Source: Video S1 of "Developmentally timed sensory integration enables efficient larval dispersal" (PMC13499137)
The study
The authors track swimming of Nematostella planula larvae at several ages between 48 and 120 h postfertilization, and examine body shape, cilia and the nervous system at the same ages.

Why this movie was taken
It is an example of the microscopy assay used to record swimming and body outline together. Larvae 96 h postfertilization swim freely in an imaging chamber with 750 µl of 14 ppt artificial sea water at room temperature, seen through a 2x objective on an inverted microscope. There is no fluorescent marker; larvae appear as dark bodies on a pale background. Single panel. The methods state 15 s recordings at 25 frames per second. No scale bar or clock is visible; no drug treatment is mentioned for this movie.

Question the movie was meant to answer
How do individual larvae move, and does their body shape change while they do so?

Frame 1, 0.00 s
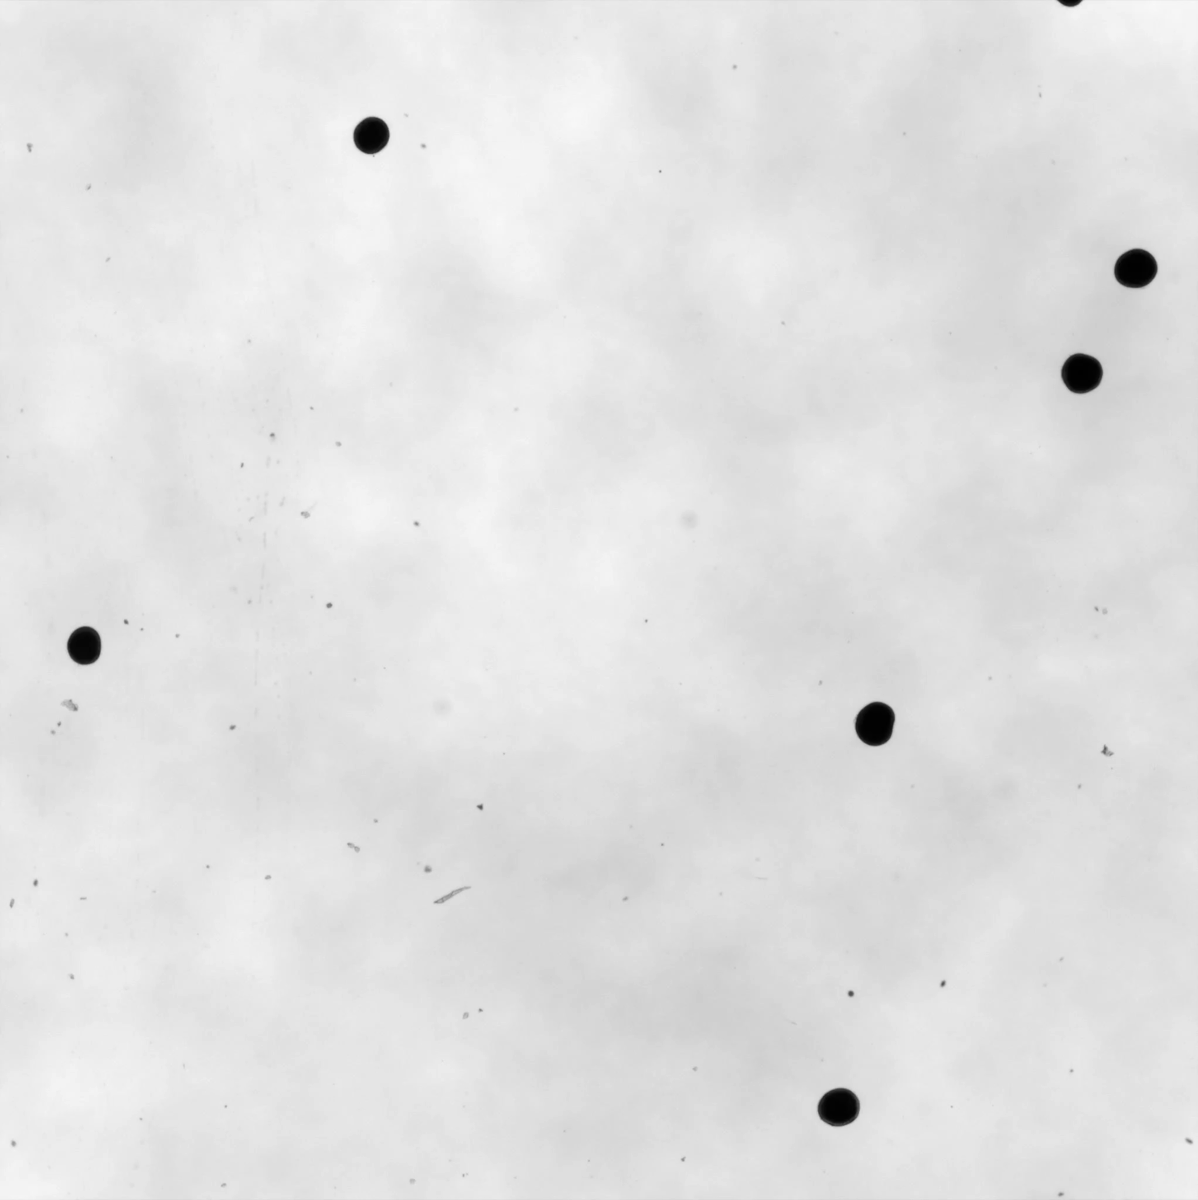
Each dark body is a *Nematostella* planula, a two-layered larva whose outer ectoderm carries one motile cilium per cell around a gastrodermis still stocked with yolk. From other work, the cilia beat in coordinated waves that push water backward, so the larva swims with its aboral pole and apical tuft leading and its mouth trailing, usually spinning about that axis. By this age a nerve net and contractile epitheliomuscular cells are also forming. Cilia can therefore supply the thrust, while contraction might reshape the body and so alter drag or heading. The recording asks whether movement and body outline change together in single animals.

At this instant six whole larvae, and the edge of a seventh, lie well apart, so neighbours probably disturb one another little. They are compact, nearly round to slightly oval, with none drawn out into a long planula or showing tentacles. A round silhouette could be a contracted larva or a longer one seen end-on, and later frames may separate these. The larva in the close-up has a slightly flattened or indented flank, perhaps local contraction or simply its fixed shape. Tissue opacity hides the mouth and gut, and the cilia are not resolved, so neither polarity nor swimming can be judged yet.

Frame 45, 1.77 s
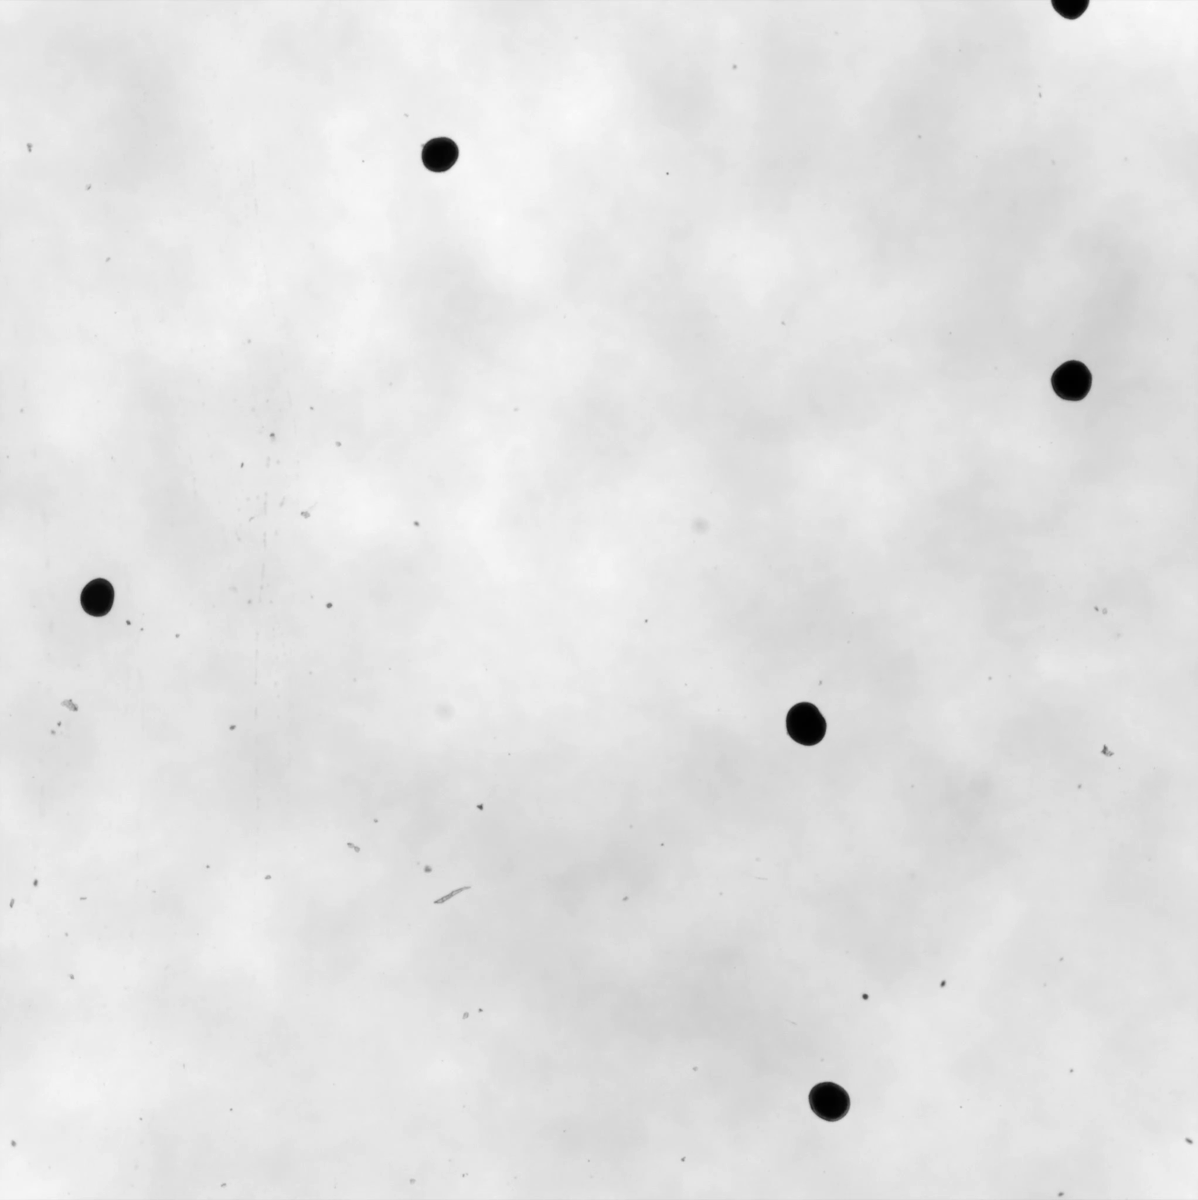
The larvae are swimming, but at very different rates. One makes a tight loop, advancing, swinging round and doubling back, covering about five body lengths but only two net, and slowest at the turn. Another climbs steadily along its long axis at under one body length per second, and two barely move. A few suspended particles drift slowly, so weak flow may explain small shifts, but not headings this varied. Ciliary thrust is the likely motor. Uneven beating around the body, or a helical path seen in projection, could produce the loop.

Body shape changes little: no larva elongates, and the ovals mostly tilt, as expected of bodies turning. The indented larva follows a shallow arc, speeding up through most of it, with its long axis across its path. As its heading swings through about 60 degrees, the dent swings with it and stays at the trailing pole. *Nematostella* planulae swim with the aboral pole in front (PMC11019245), so the dent probably marks the oral end. A dent that holds its place on a turning body suggests a fixed feature more than a passing contraction, though small contractions remain possible. One larva leaves the field and the partial seventh is entering.

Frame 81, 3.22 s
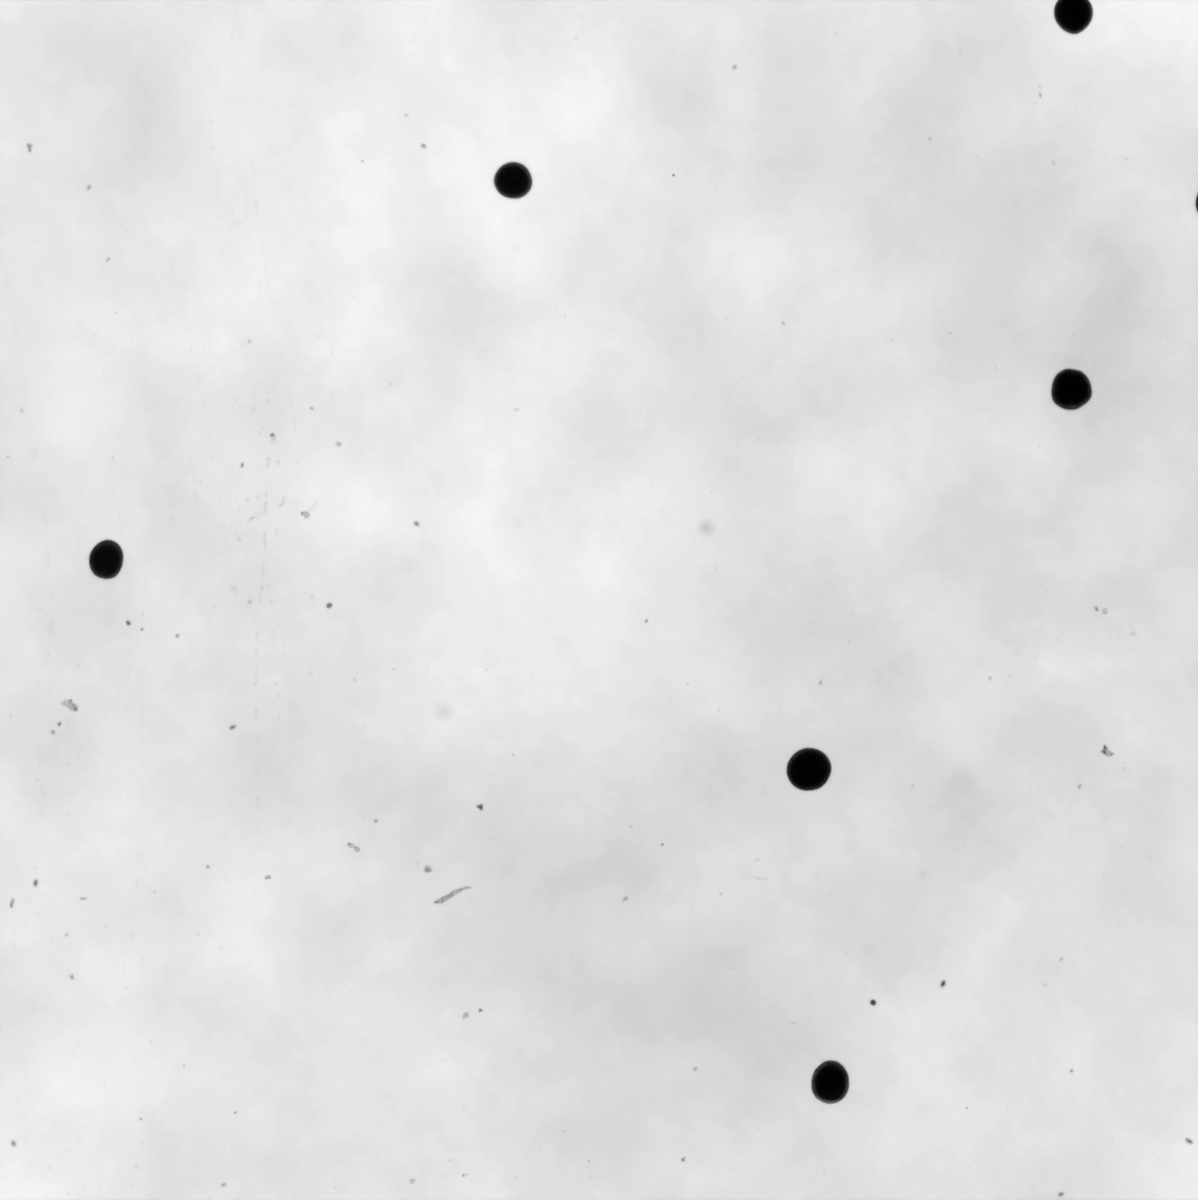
The fastest larva is probably following a helical path. It sweeps through a curve at 3-4 body lengths per second, slows almost to a stop, then starts back, covering about three and a half body lengths for two net, much like the earlier loop. Its silhouette is slightly oval while fast and nearly round when slow, as expected if it turned to swim partly toward or away from the viewer. A real drop in ciliary thrust remains possible.

The lowest larva swings its long axis upright and then picks up speed along it, which fits ciliary steering followed by thrust. The steady climber keeps its oval form at about 0.7 body lengths per second. The indented larva advances at a similar speed, yet its notch disappears and its outline ends slightly wider across its direction of travel. Rotation hiding a fixed notch is likely, but relaxation is not excluded. The two slowest larvae shift no more than the drifting particles. No larva clearly elongates.

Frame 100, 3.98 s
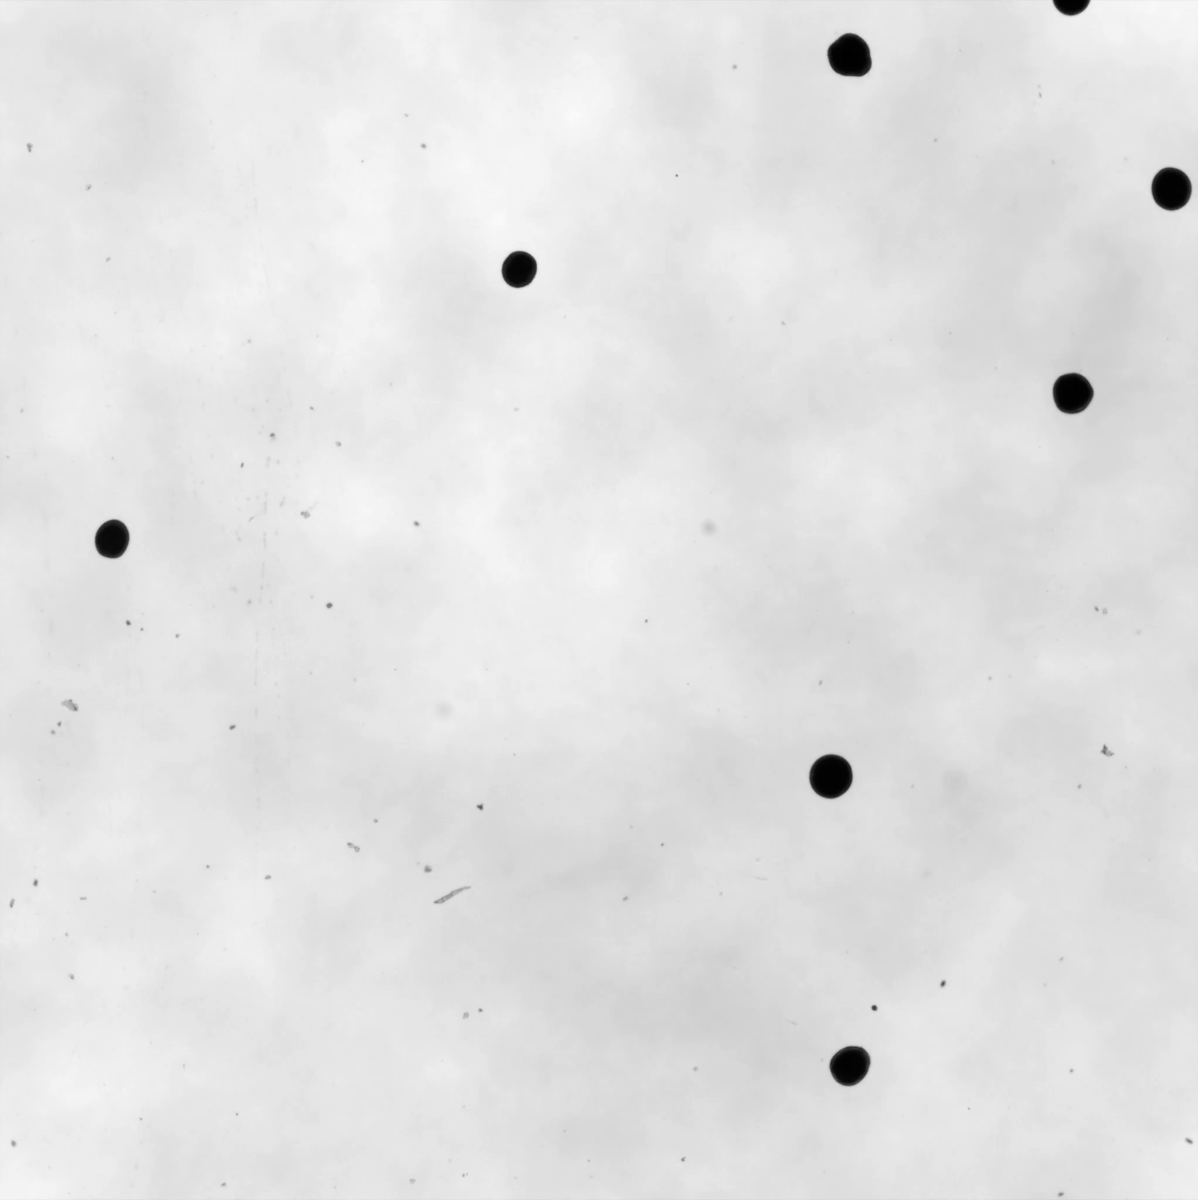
The fastest larva regains full speed almost at once after its near-stop, so that pause was brief and its cilia can clearly still deliver full thrust. It reaches about 3.5-4 body lengths per second within a few tenths of a second and then holds close to that around a smooth arc. This fits a helical turn, though a brief drop in ciliary beating is not excluded. Its faint oval now lies across its path and swings round with its heading. The body may therefore be slightly wider than long, or its swimming axis may be tilted toward the viewer.

A newly entered, larger larva covers ground about as fast, at nearly 3 of its own body lengths per second, carrying a blunt corner beside a shallow indentation on its leading side. The corner persists through the interval, so fixed shape is more likely than a quick contraction, but a sustained one is possible. A nearly round larva also enters, at about 1.2.

The steady climber moves along its long axis at 0.7 body lengths per second. The lowest larva quickens from about 0.6 to 1, its long axis swinging with its curving path but held some 20 degrees off it. One larva stays nearly still; another slow one slips partly out of view. Swimming speed thus varies severalfold among similarly compact bodies, probably reflecting differences in ciliary activity or orientation.

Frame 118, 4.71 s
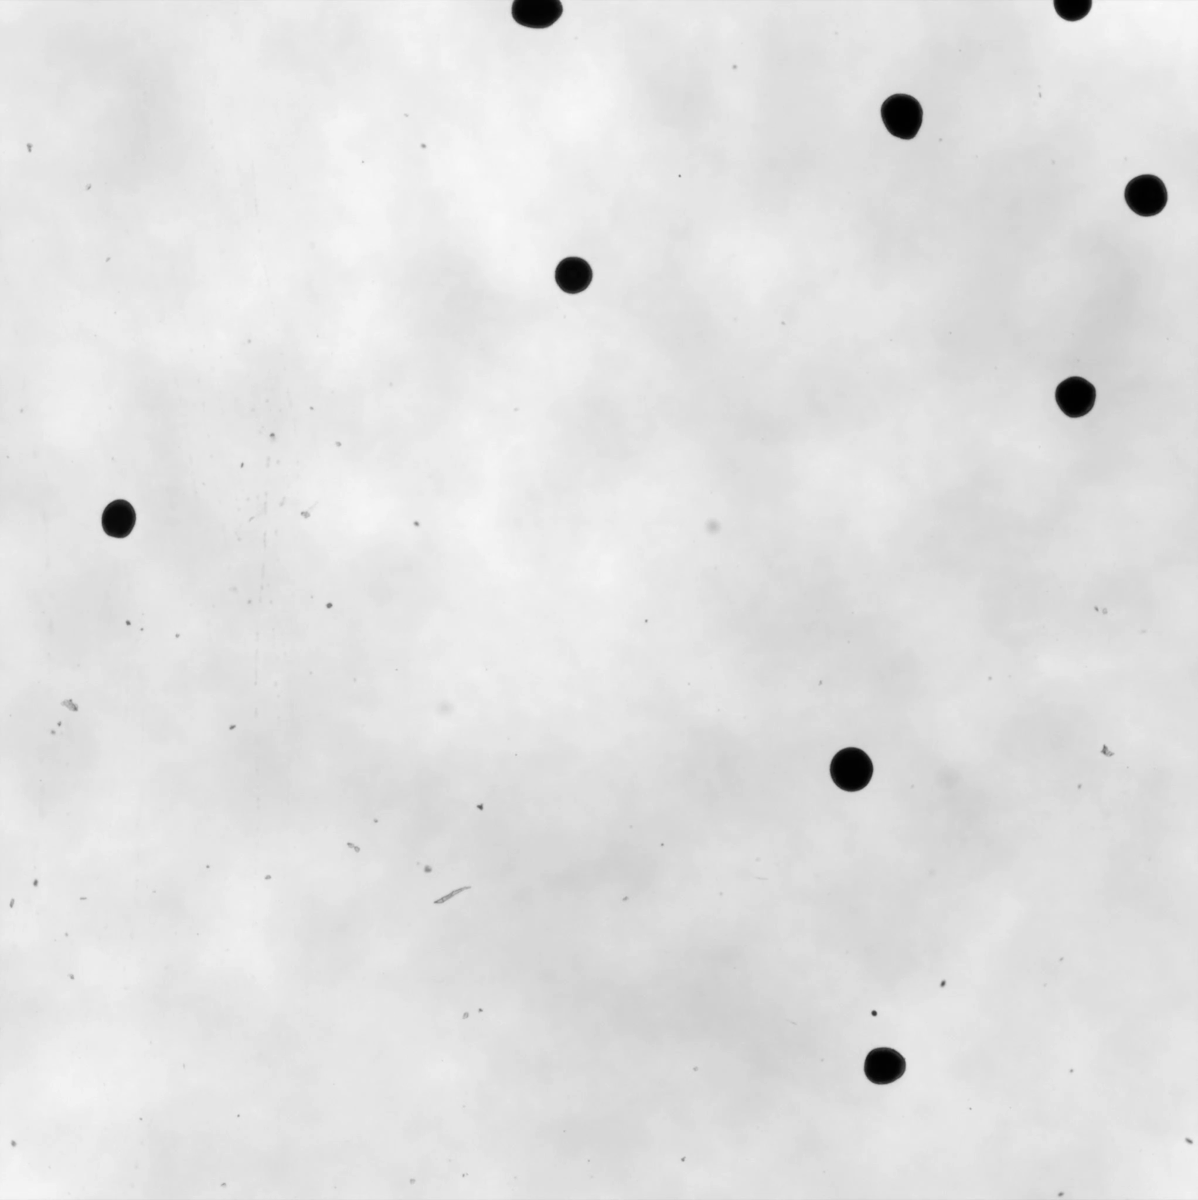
The fastest larva again loses its forward speed, probably as the next turn of a helical path. It decelerates smoothly from about 3.6 body lengths per second to almost no visible movement, and its silhouette becomes nearly circular. It did much the same roughly 1.7 s earlier, so the recurrence favours swimming toward or away from the viewer over random pauses, though rhythmic slowing of the cilia is not excluded.

The lowest larva moves at 1.0-1.3 body lengths per second along a bending path. Its long axis swings with the heading yet stays about 20 degrees off it, as expected if cilia steer the whole body. The formerly indented larva is now nearly round and curves steadily at about 0.7. A more irregular larva holds about 2.5 body lengths per second while its outline shifts from blunt-cornered to slightly egg-shaped. Axial rotation could expose this different profile, but mild contraction is possible.

A larva entering at speed looks broad along its path, but part of its body is out of view, so true elongation cannot be judged. One larva barely exceeds the particle drift.

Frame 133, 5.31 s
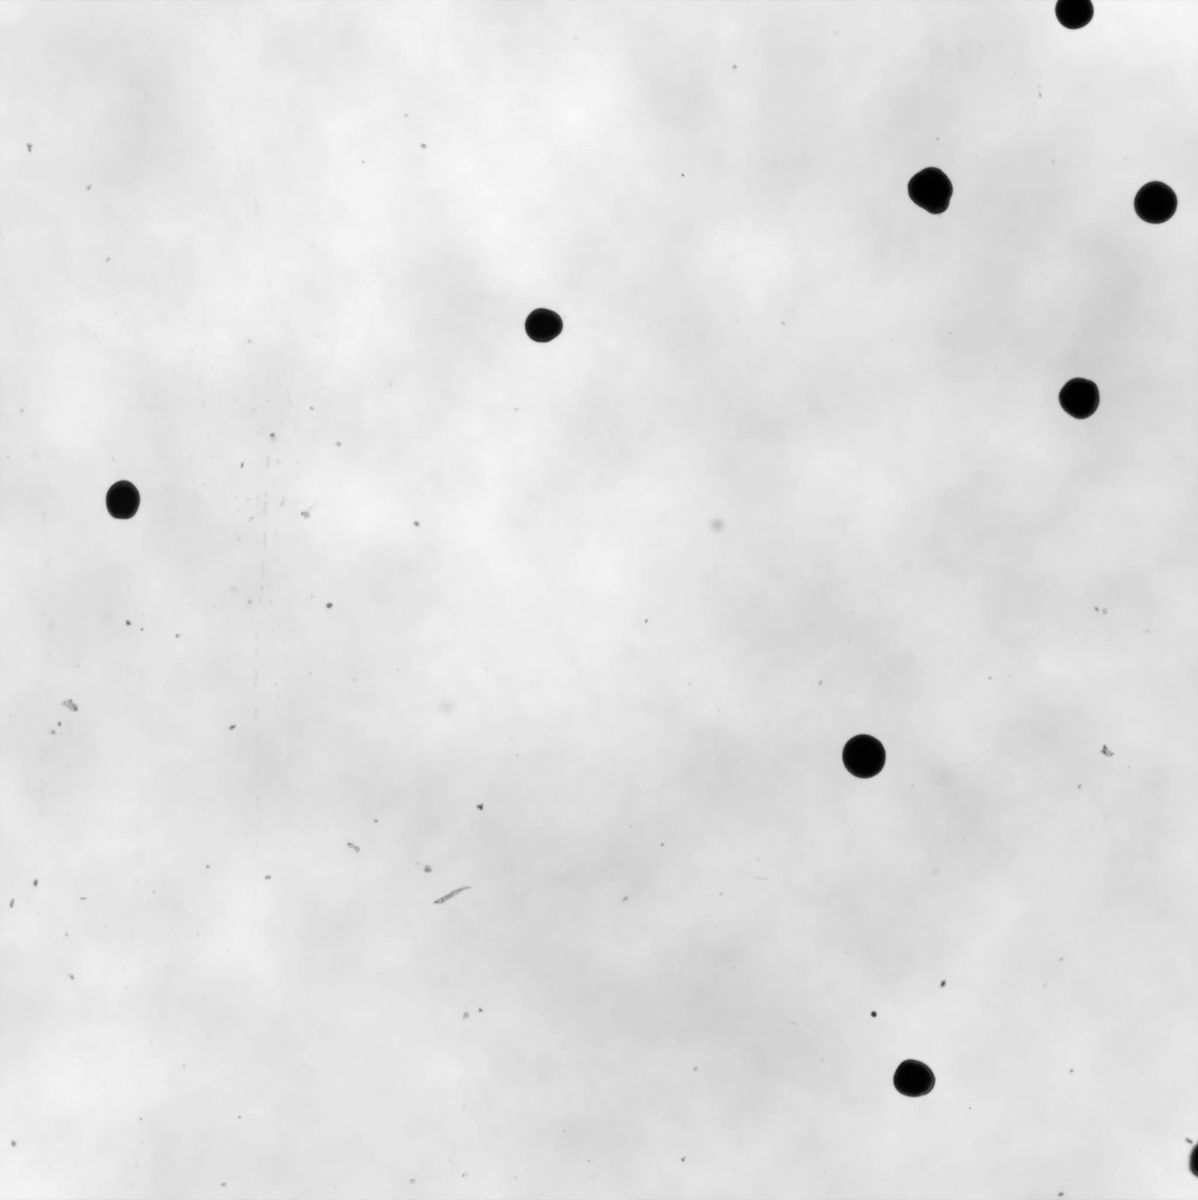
The fastest larva turns out of its near-stop and regains speed over about 0.5 s, from roughly half a body length per second to nearly 4. This second recovery, about 1.7 s after the first, strengthens the case for a helical path seen in projection, though rhythmic ciliary slowing is not excluded. Its silhouette again changes from round to slightly oval as it speeds up, with the broad axis across its path, so its body may really be wider than long.

The irregular larva quickens from about 2.4 to 3 body lengths per second as a blunt bulge appears on its leading side, flanked by shallow indentations. This reversal of the earlier smoothing favours axial rotation of a fixed feature, though reversible contraction is not excluded. The lopsided shape does not stop its cilia from driving it fast.

A nearly round larva that had swum in slows almost to a stop and swings back the way it came, a turn like those of the fastest larva. The climber cruises along its long axis and the lowest larva some 20 degrees off its own, its outline now faintly three-cornered. One larva creeps no faster than the suspended particles. The broad larva leaves before its full outline is seen, so elongation in it stays untested.

